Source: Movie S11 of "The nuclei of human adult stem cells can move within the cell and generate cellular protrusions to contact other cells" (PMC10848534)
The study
The authors culture human bone marrow-derived mesenchymal stem cells (hBM-MSCs, from healthy donors, passages 3-4) in neural induction medium (serum-free medium with retinoic acid and dibutyryl cAMP) and follow their nuclei by live fluorescence labelling, time-lapse and confocal microscopy.

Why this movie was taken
It is one of a set following individual nuclei after induction. Cells were transfected with histone H2B-eGFP, which labels chromatin, so green shows the nucleus; the cell body and cytoplasm are not labelled. This is a single panel, fluorescence only; a companion movie (Movie S10) shows phase contrast plus H2B-eGFP. Widefield microscope, 40X objective, one image every 10 min, within the first 70 h after induction medium was added; cells do not all respond at the same time or rate. Arrows are added by the authors. No clock or scale bar is seen in the frames checked, so the exact start and end times are not known.

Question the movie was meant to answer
What, if anything, happens to the shape and position of the nucleus over time in neural induction medium?

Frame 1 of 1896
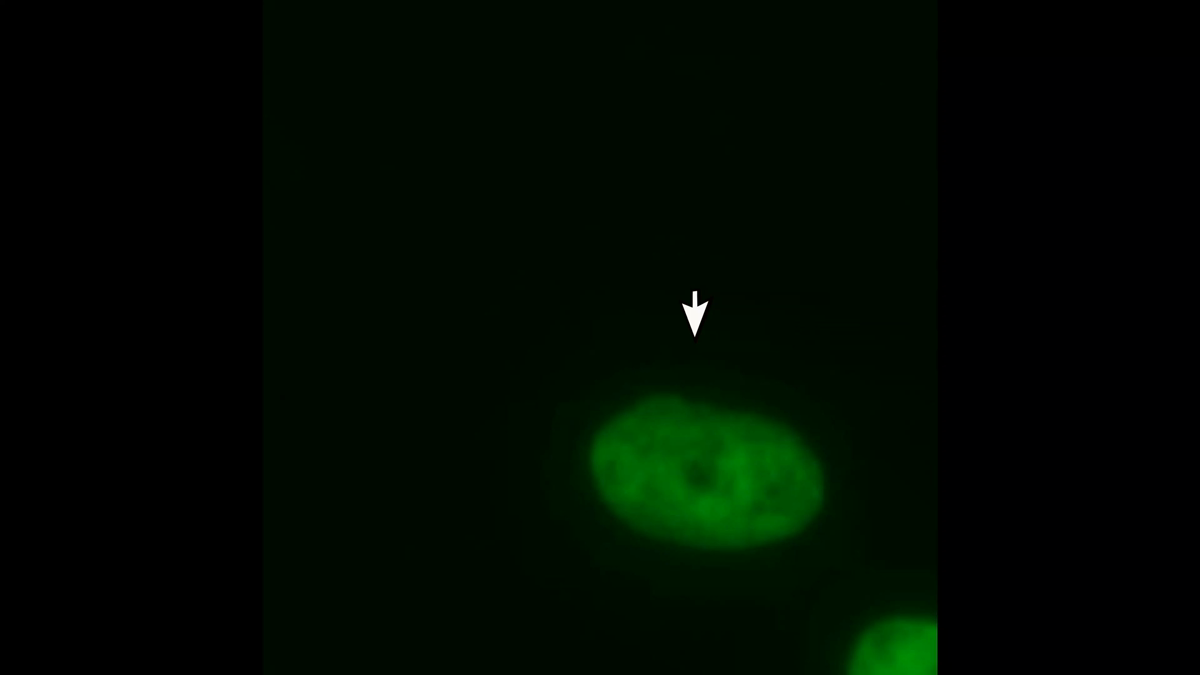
The marked mesenchymal stem cell is in interphase. Its H2B-eGFP chromatin is decondensed and fills a single broad oval nucleus, with no condensed chromosomes and no fragments that would suggest mitosis or apoptosis. The chromatin is mildly uneven, and it leaves a round central gap and fainter ones toward the ends, probably nucleoli, which contain little H2B. The outline is mostly smooth, with only a slight shallow flattening on the side facing the arrow, so the envelope is not strongly deformed. Part of a second, brighter nucleus lies nearby; transfected cells often differ in how much H2B-eGFP they carry.

In spread MSCs, the lamina and chromatin resist deformation, while actin stress fibres press the nucleus flat and LINC complexes couple it to actin, microtubules and motors. Shape and position therefore reflect a force balance. Induction could shift it: retinoic acid acts on gene expression through nuclear receptors, and dibutyryl cAMP activates PKA, which in many cells lowers RhoA-driven contractility. The experiment asks whether the nucleus then rounds, bends, lobes or moves. Because cytoplasm is unlabelled, nuclear position within the cell cannot be read directly, and this first image alone cannot show whether the response has begun.

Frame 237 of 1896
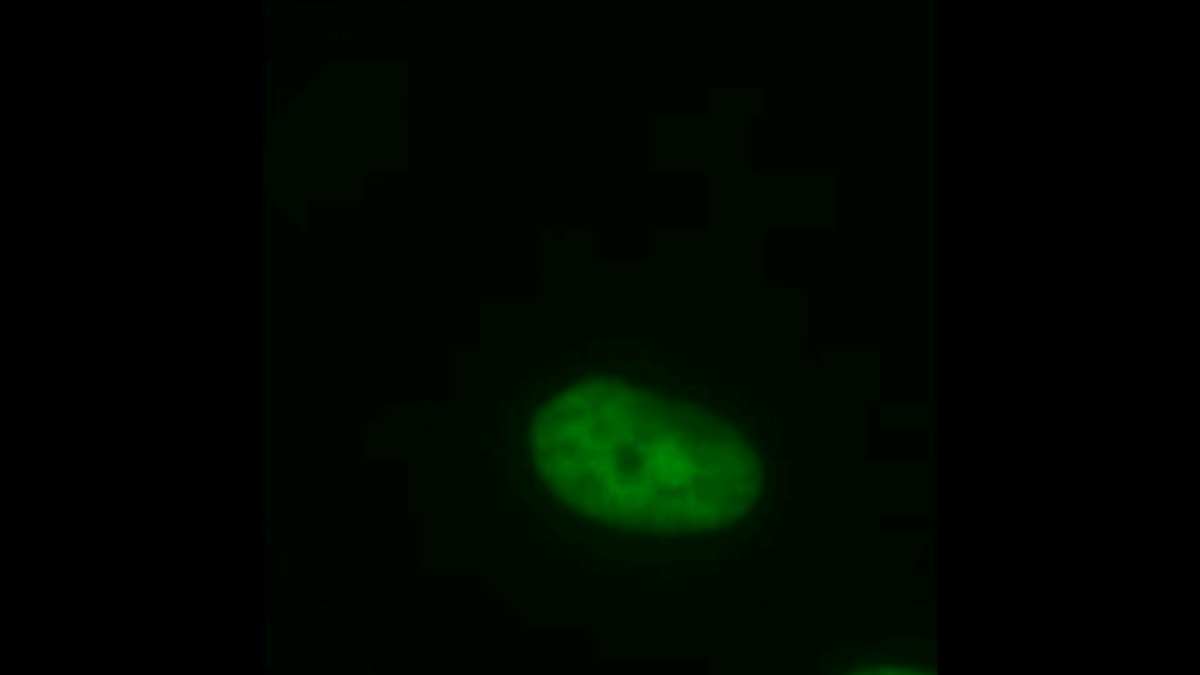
The nucleus is being displaced and slightly rotated while largely keeping its shape. It stays almost in place at first, then shifts by roughly a quarter of its length, away from the end nearest its neighbour, and its long axis tilts modestly. The central nucleolus-like gap travels with it, and the chromatin stays decondensed, so this is still an interphase nucleus moving as a coherent body. The neighbour's nucleus withdraws toward the field edge even while this one is nearly still, which argues against stage drift alone. Whole-cell migration could carry the nucleus, or actin flow and microtubule motors could pull it through LINC complexes; without labelled cytoplasm, these cannot be separated.

The flattened side persists, and H2B signal along part of it becomes relatively dim. In widefield this probably means the nucleus is thinner or slopes there, perhaps under local cytoskeletal pressure, although chromatin redistribution is possible. No deep fold or lobe has formed.

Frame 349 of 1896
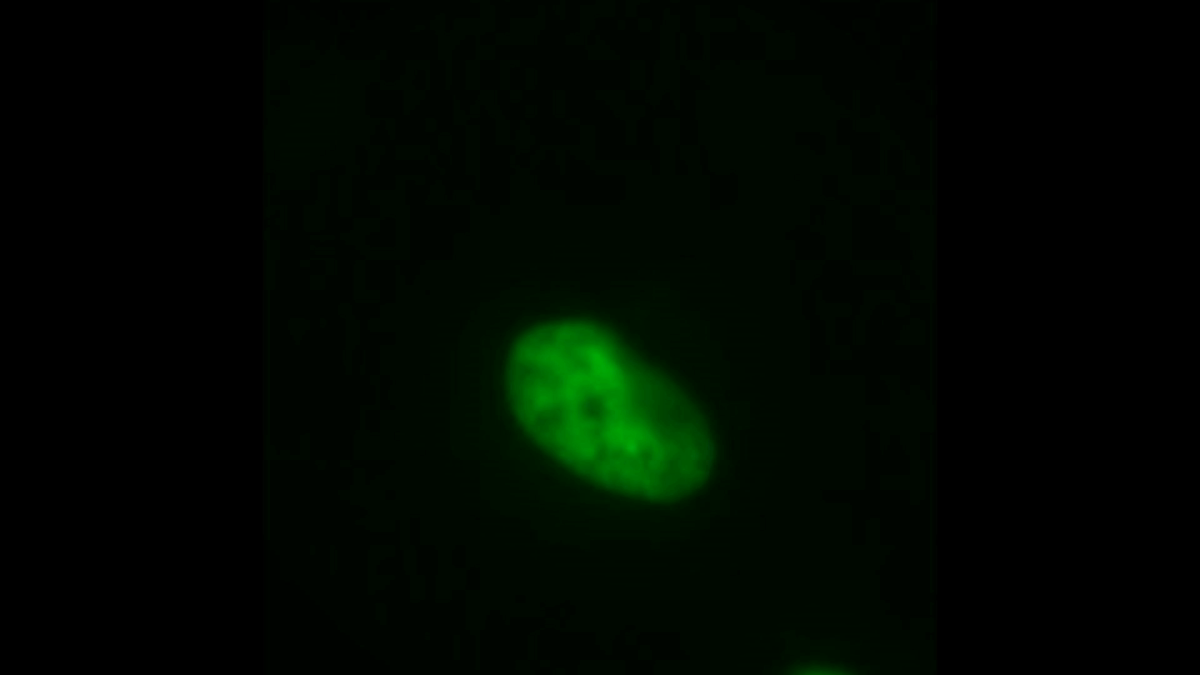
The nucleus is turning and developing an indentation on its flattened side, while its chromatin stays in interphase. Its long axis tilts by perhaps 15-20° in two steps, one early and one at the end, with little rotation between them. The nucleolus-like gaps turn with the chromatin. Because the neighbour's nucleus leaves view and then re-enters as this one makes its last shift, stage drift may add to that displacement, but it cannot explain the rotation, which suggests torque from the cytoskeleton or turning of the whole cell.

A bright ridge of H2B signal now borders the dim strip on the flattened side, and a shallow notch marks where the strip meets the broader end. This strengthens the idea of a local slope or groove, probably pressed in by actin or a centrosome-based microtubule array, neither of which is labelled. The signal also brightens overall, which could reflect a thicker, less flattened nucleus, but also more H2B-eGFP or a focus change.

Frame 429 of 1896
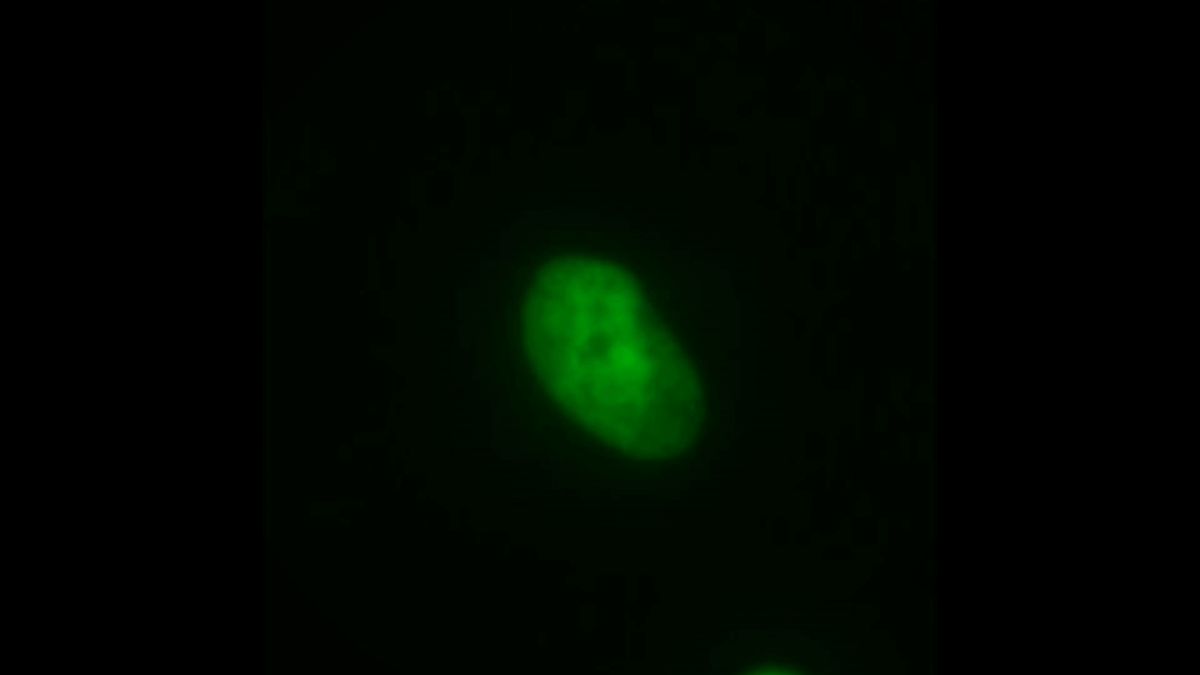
The nucleus keeps turning and travelling while its chromatin redistributes in projection, giving a brighter broad end and a dimmer narrow end. It rotates about another 15° in the same sense, mostly in the first half, then mainly translates, moving about a quarter of its length overall. The neighbour's nucleus leaves view just as this one starts moving the opposite way, so stage drift alone cannot explain the motion. The nucleolus-like gaps turn with the chromatin, as expected if the whole nucleus is torqued by the cytoskeleton or carried by a turning cell.

The dim strip now spreads into the narrow end, where chromatin texture fades, and the bright ridge condenses beside the central gap. This end is probably thinner or tilted out of focus, rather than losing DNA. The shallow notch persists without deepening, so there is no lobe yet. The earlier overall brightening has not lasted, which weakens the idea of a lasting thickening.

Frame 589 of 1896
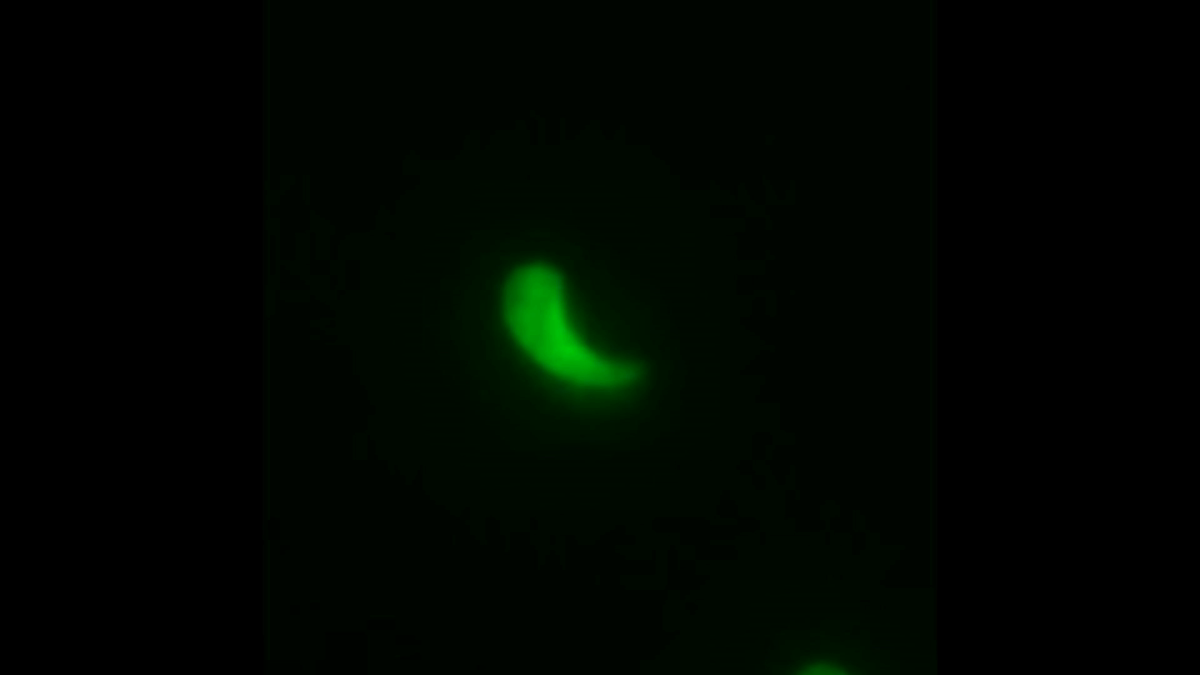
The nucleus folds and collapses from a flattened oval into a smooth crescent, its first large deformation. It changes little at first, then the H2B ridge extends from beside the central gap to the margin and sharpens into a bright crease. The dim strip and narrow end beyond it are then drawn in over roughly two hours, while the broad end stays nearly in place. The crease's outer tip becomes the crescent's tapered horn, and the concavity lies on the formerly flattened side, so the earlier dim strip and ridge were probably a developing fold.

Projected area falls to about a third while signal peaks during folding, suggesting a thicker or edge-on nucleus. The cell margin is invisible here, but the companion phase-contrast movie of this same cell (Movie S10) shows it retracting and rounding up in these same images, with granular cytoplasm filling the hollow. Loss of the tension that spread the nucleus is therefore the likeliest cause; in endothelial cells, rounding a flat nucleus wrinkles its lamina at constant volume and surface area (PMC12910434). Actin or a centrosomal array may also push into the hollow, but neither is labelled. Chromatin texture and the nucleolus-like gap fade, perhaps from overlap and defocus as well as compaction. No chromosomes or fragments appear, which argues against mitosis or late apoptosis, though early pyknosis cannot be excluded.

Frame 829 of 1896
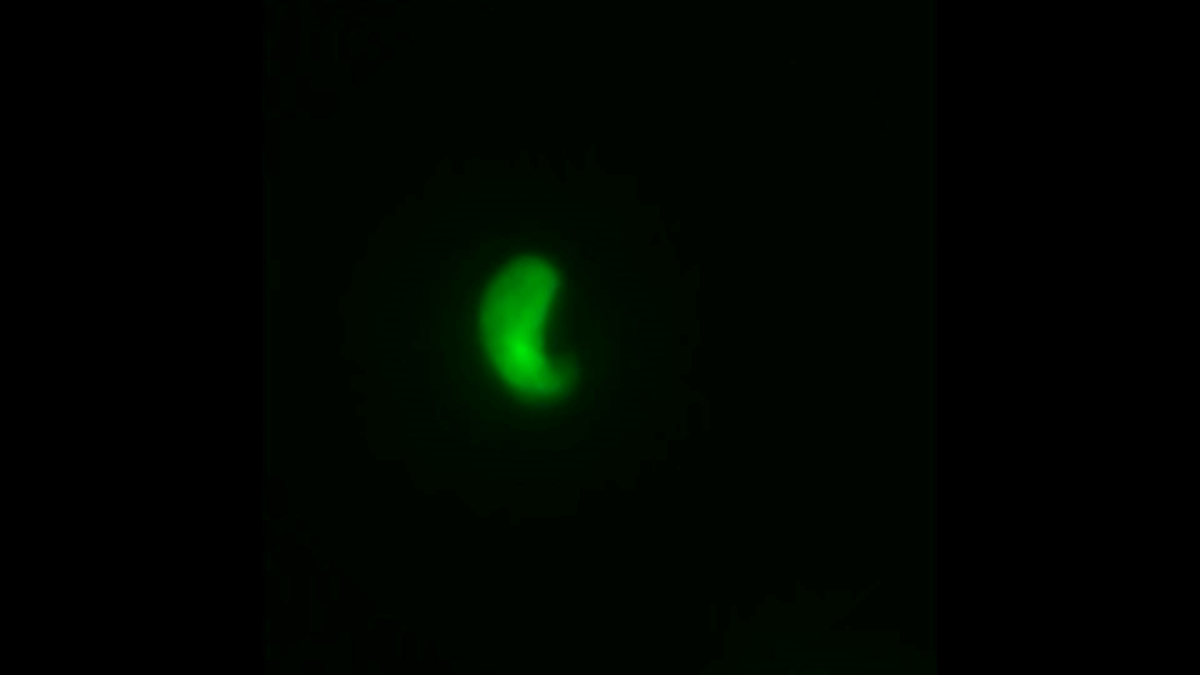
The nucleus holds its fold and remodels around it, turning from a slender crescent into a stubbier kidney shape. Most of the change comes in the first half: the tapered horn is drawn in toward the bend while the broad end widens slightly, and the line joining the two ends swings by roughly 25°. After that the outline mainly wobbles, so the bent form is now fairly stable. The hollow stays on the same side, which suggests a lasting constraint, probably a cytoskeletal array or organelles packed there in a retracted cell, though neither is labelled.

H2B signal concentrates into a bright focus at the bend while the horn tip dims and blurs. The nucleus is probably doubled over or thicker at the bend, with the horn curling out of the focal plane; local chromatin compaction is less certain. Projected area shows no clear further loss, faint mottling persists in the broad end, and no fragments appear, all of which makes progressive pyknosis less likely.

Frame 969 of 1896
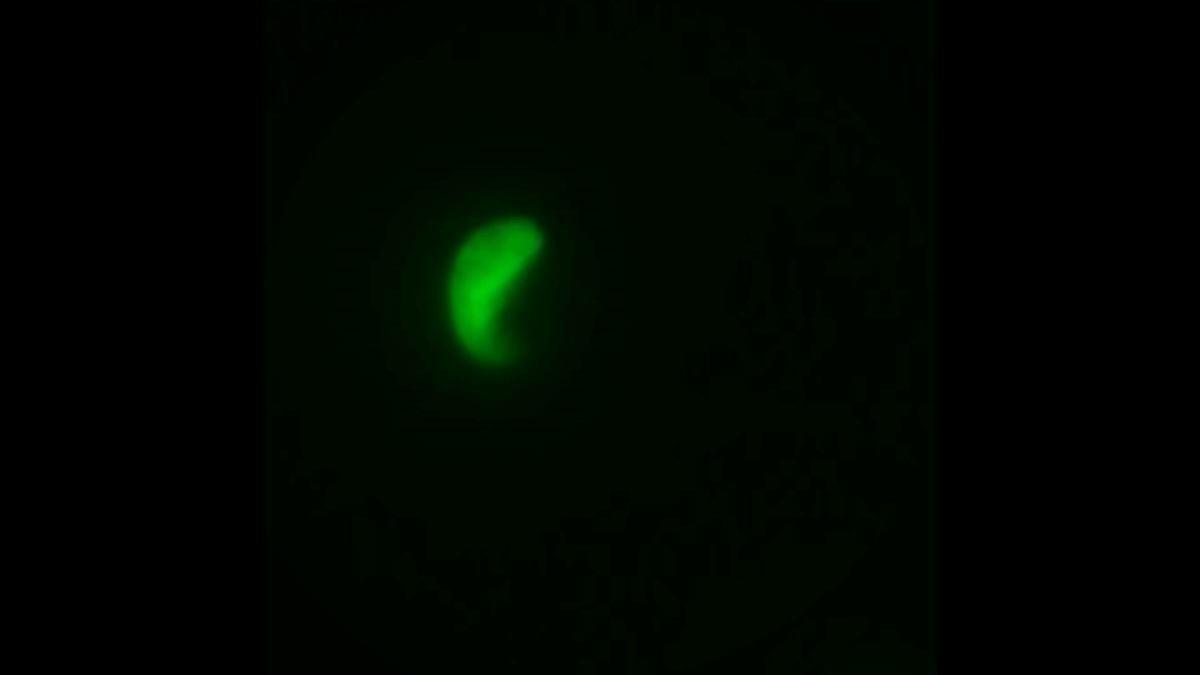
The folded nucleus is rocking rather than settling: its bend tightens, then partly relaxes. The broad end first swings through roughly 45°, fastest midway, while the hollow narrows to a sharp notch beside the shortened horn. It then swings back by about 30° and turns forward again by less. The nucleus also shifts by about a third of its length. This weakens my earlier view that the bent form was fairly stable.

During the backswing, the compact H2B focus at the bend spreads into an oblique ridge, and a dim veil of chromatin appears in the hollow. Probably the fold opens slightly or the nucleus rolls about its long axis, exposing a thin, out-of-focus flap. Such reversible deformation suggests a pliable nucleus under changing cytoskeletal forces, perhaps from motors acting through LINC complexes, although turning of the whole unlabelled cell could contribute. Fine mottling becomes clearer in the broad end, and no fragments appear, further weakening pyknosis.

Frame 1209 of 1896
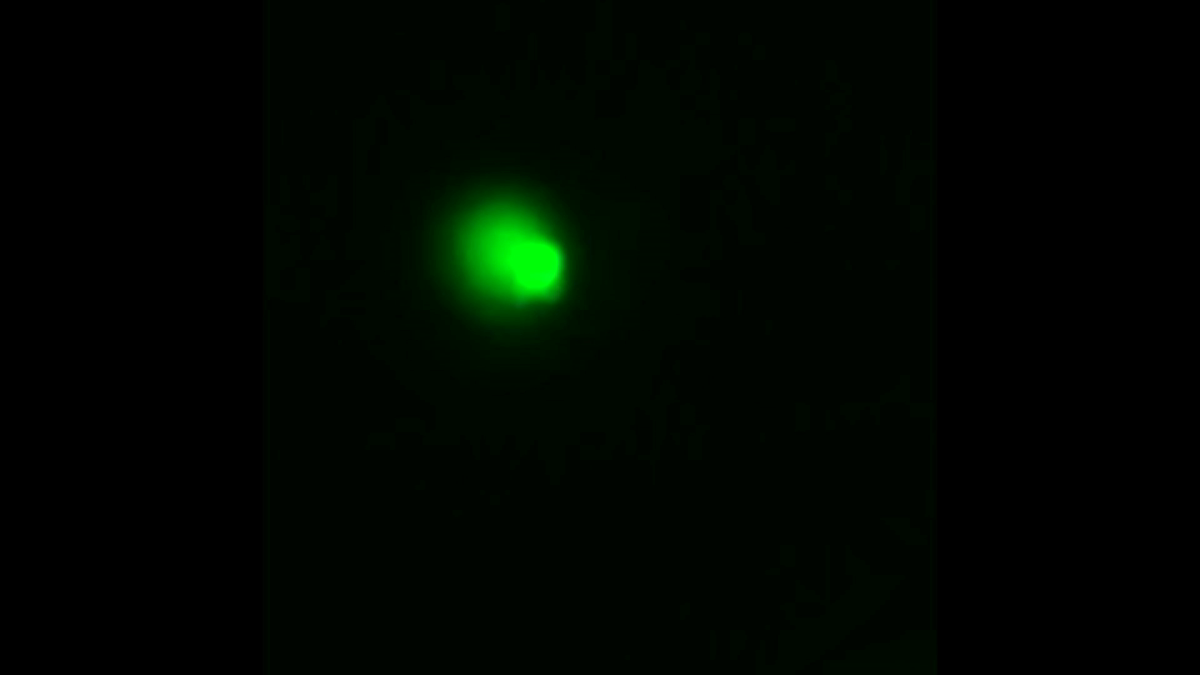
The nucleus unfolds, then remodels a second time, drawing one half out into a tail below a rounded head. Early on, the crescent opens into a broad kidney shape as the thin flap spreads into the hollow; its projected area grows by about 40% while it dims, but stays well below that of the original oval. This supports folding or edge-on viewing, rather than irreversible compaction, as part of the earlier shrinkage. A sharp notch then cuts into the formerly convex side, relaxes over about 50 min, and returns. Over the next 40 min or so the half beyond it narrows into a tapered tail, with H2B brightest where tail meets head. Force is therefore not confined to the old hollow, which corrects my idea of a lasting one-sided constraint; an actin band or microtubule bundle could pinch the nucleus, though neither is labelled.

In the last image, H2B signal gathers into an intense, rounded mass beside a diffuse glow. Head and tail were separate only 10 min earlier, so the tail is probably seen end-on with the head out of focus. The companion phase-contrast movie of this cell shows that it had already rounded many hours before and is now elongated, with the nucleus at one pole, which argues against mitotic rounding. Apoptotic condensation cannot be excluded from this image alone; reappearance of the tail would argue against it.

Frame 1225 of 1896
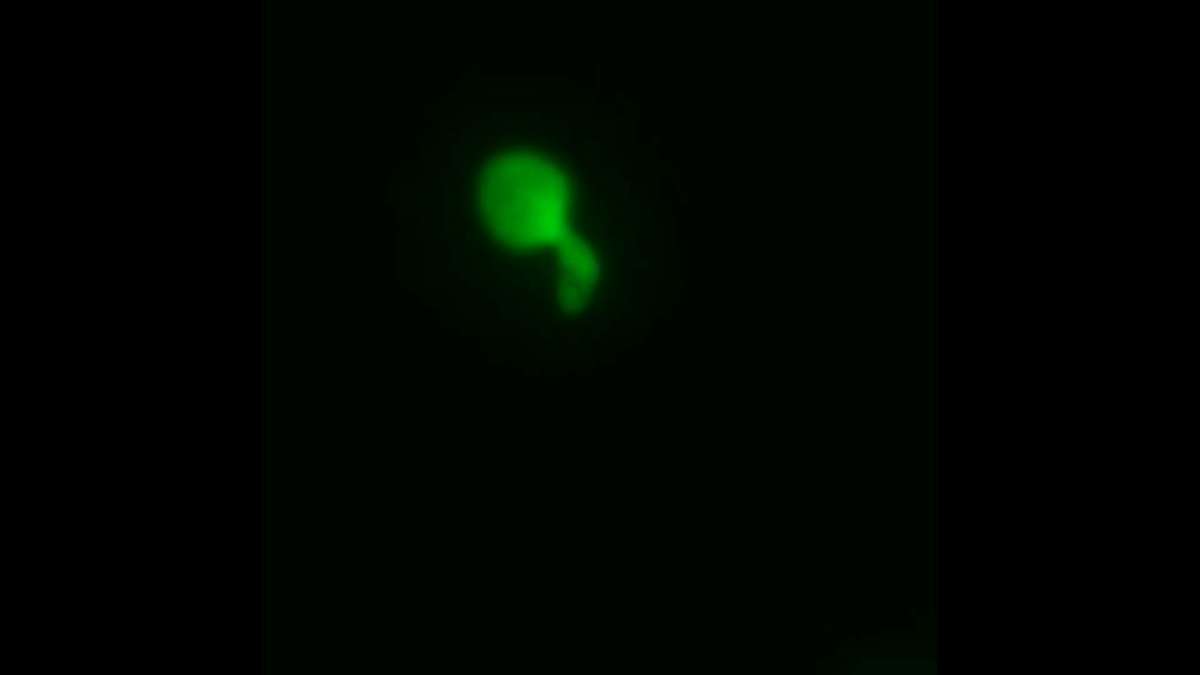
The nucleus comes back into view with two unequal lobes, a large round one and a small bent one, joined by a narrow chromatin neck. Within 20 min the intense H2B mass elongates and dims while a tapered tip emerges, the diffuse glow beside it resolves into the sharp-edged round lobe, and the tip lengthens into the small lobe. The head and tail seen just before the compact image have therefore persisted, and the neck between them is now longer and clearer. This supports an end-on, partly out-of-focus view rather than real compaction. Such rapid recovery, with smooth lobes and faint mottling in the small one, argues strongly against apoptotic condensation; no chromosomes are resolved, so mitosis is also unlikely.

H2B signal stays continuous through the neck and is brightest at its base, where chromatin may be crowded or the nucleus thicker. In the companion phase-contrast movie of this cell, the large lobe sits against the cell's edge and the small lobe reaches into broad, granular cytoplasm. The small lobe is thus not squeezed into a narrow part of the cell; an internal actin band or microtubule bundle is more likely, but neither is labelled. The nucleus is lobed rather than visibly divided, although widefield imaging cannot show whether the envelope is continuous.

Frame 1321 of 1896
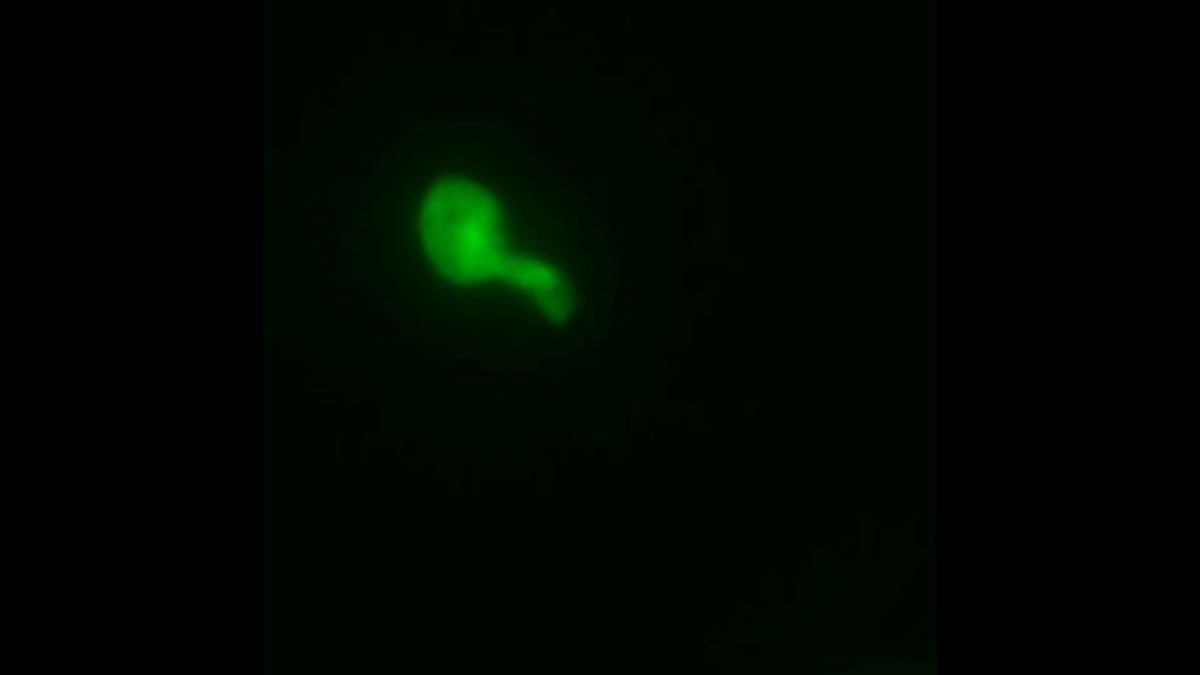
The nucleus keeps its two-lobed form, but its lobes rock about a flexible chromatin bridge, reversing within tens of minutes. The line between them turns about 30° toward the small lobe's concave side, returns by a similar amount in one 10-min step, and turns the same way again. It then holds briefly and swings back by almost 50°, with the neck ending longer and the large lobe ovoid. H2B signal stays continuous through the neck, which broadens into a funnel late in the swing and then narrows again, so the constriction varies in strength without progressing to separation.

The large lobe regains mottled chromatin with small dark gaps, perhaps nucleoli, which further weakens apoptosis or mitosis, although better focus may contribute. Late on, the large lobe moves away from the small one's tip while the neck straightens and brightens. This suggests the small lobe is held back or pulled separately, probably by microtubule motors or actin acting through LINC complexes; some of the movement could still come from changes in the shape of the unlabelled cell. The small lobe's dim tip is probably thinner or out of focus.

